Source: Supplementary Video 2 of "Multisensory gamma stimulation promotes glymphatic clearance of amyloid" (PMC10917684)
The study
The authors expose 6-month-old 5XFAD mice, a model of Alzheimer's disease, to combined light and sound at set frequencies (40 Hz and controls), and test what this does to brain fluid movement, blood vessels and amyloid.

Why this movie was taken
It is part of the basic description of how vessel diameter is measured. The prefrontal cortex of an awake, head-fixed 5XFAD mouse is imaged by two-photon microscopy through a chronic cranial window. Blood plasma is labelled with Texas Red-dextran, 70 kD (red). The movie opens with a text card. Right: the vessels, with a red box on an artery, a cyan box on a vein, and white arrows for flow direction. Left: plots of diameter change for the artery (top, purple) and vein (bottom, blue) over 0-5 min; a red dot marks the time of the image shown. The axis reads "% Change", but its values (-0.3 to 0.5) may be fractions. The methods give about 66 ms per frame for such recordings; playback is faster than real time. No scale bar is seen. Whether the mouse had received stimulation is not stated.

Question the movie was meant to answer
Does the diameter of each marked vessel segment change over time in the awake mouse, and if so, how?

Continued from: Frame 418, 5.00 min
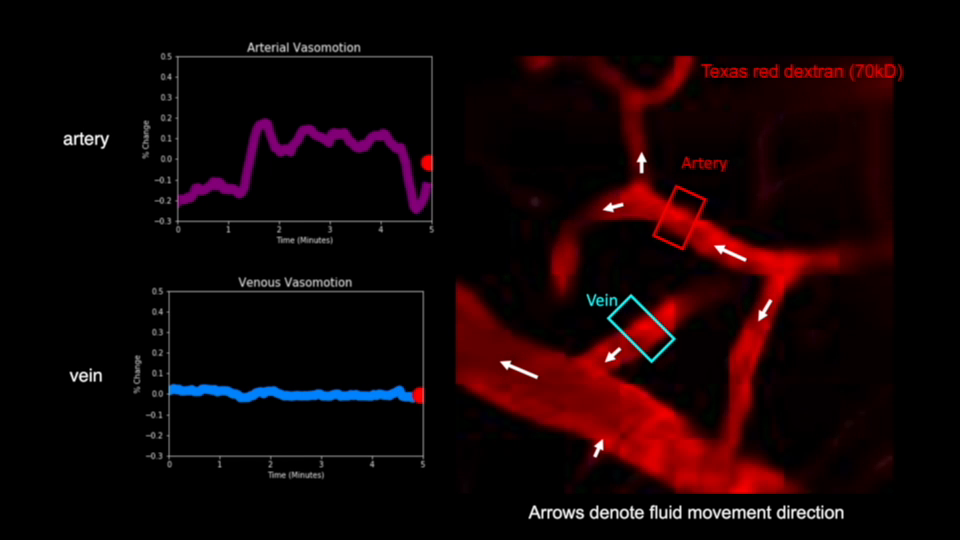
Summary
Smooth muscle in the artery wall sets arterial calibre, whereas the vein has little contractile muscle and mostly follows pressure passively. Plasma dextran outlines both lumens in this awake 5XFAD mouse. On the plot clock, the artery began constricted at about -0.2, relaxed slightly by 0.85 min and tightened to about -0.16 by 1.25 min. It then dilated within about half a minute to +0.17 near 1.7 min. Until about 4.1 min it stayed wide, cycling between roughly +0.03 and +0.14. It constricted quickly to -0.24 near 4.7 min and was reopening at the end, to about -0.02, with the lumen itself visibly widening. The upstream and branch arteries widened and narrowed with it. The vein stayed within about 0.03 of its reference. Changing smooth muscle calcium, driven by arousal, neural activity or spontaneous vasomotion, probably caused the arterial swings, but none of these was measured. Perivascular fluid was not labelled.

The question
Partly answered. The measured artery changes diameter substantially, in slow, irregular swings spanning about 0.4, while the vein varies by only about 0.05. The 2.07 min frame shows the narrow artery, 3.15 min the dilated one, 4.65 min its renewed narrowing, and 5.00 min both nearly complete traces. The marked arterial lumen widens by about 40-45% from its low near 1.25 min to its peak, matching the plot only if the axis shows fractions. Both traces average almost exactly zero, so zero is probably each vessel's own mean, not a resting baseline. The tissue does not shift sideways, and the sharpness of fine vessels does not follow arterial width, so movement or focus is a poor explanation. Plotted points are about 3 s apart and cannot show heartbeat pulsation, despite the opening title. One artery and one vein cannot establish typical behaviour or any effect of amyloid or stimulation.

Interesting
First, the artery moves quickly between constricted and dilated levels, staying wide for about three minutes. "Awake" here may mean only unanaesthetised. In other work, head-fixed mice often fall asleep; arterioles then swing by about 38% of their diameter in non-REM sleep, against 17% at awake rest, and constrict rapidly on waking (PMC7758068, PMC9941497). A nap ended by waking would fit this record, but so could another change in behavioural state. Confidence is high for the transitions, low for the cause. EEG, muscle, pupil and whisking recordings would test it.

Second, the dilated artery cycles every 35-50 s, slower than typical 0.1 Hz vasomotion, and most neighbouring arterial segments follow. Noradrenaline in sleeping mice fluctuates every 30-50 s (PMC13524380) and could pace it. Confidence is low, because only a few cycles were seen and neither sleep nor noradrenaline was measured. Longer recordings with EEG, a noradrenaline sensor and adrenergic blockers would test this.

Third, the vein narrows by about 3% around 1.5 min, starting just before the artery opens, and rises slightly early in the constriction near 4.5 min. The early start speaks against compression by the widening artery. In other awake mice, large draining veins lose blood at the onset of running before the cortical vessels fill (PMC11931294), so a movement could explain it; a small focus change is not excluded. Confidence is low. Locomotion recording with volumetric imaging across many vessel pairs would distinguish these.

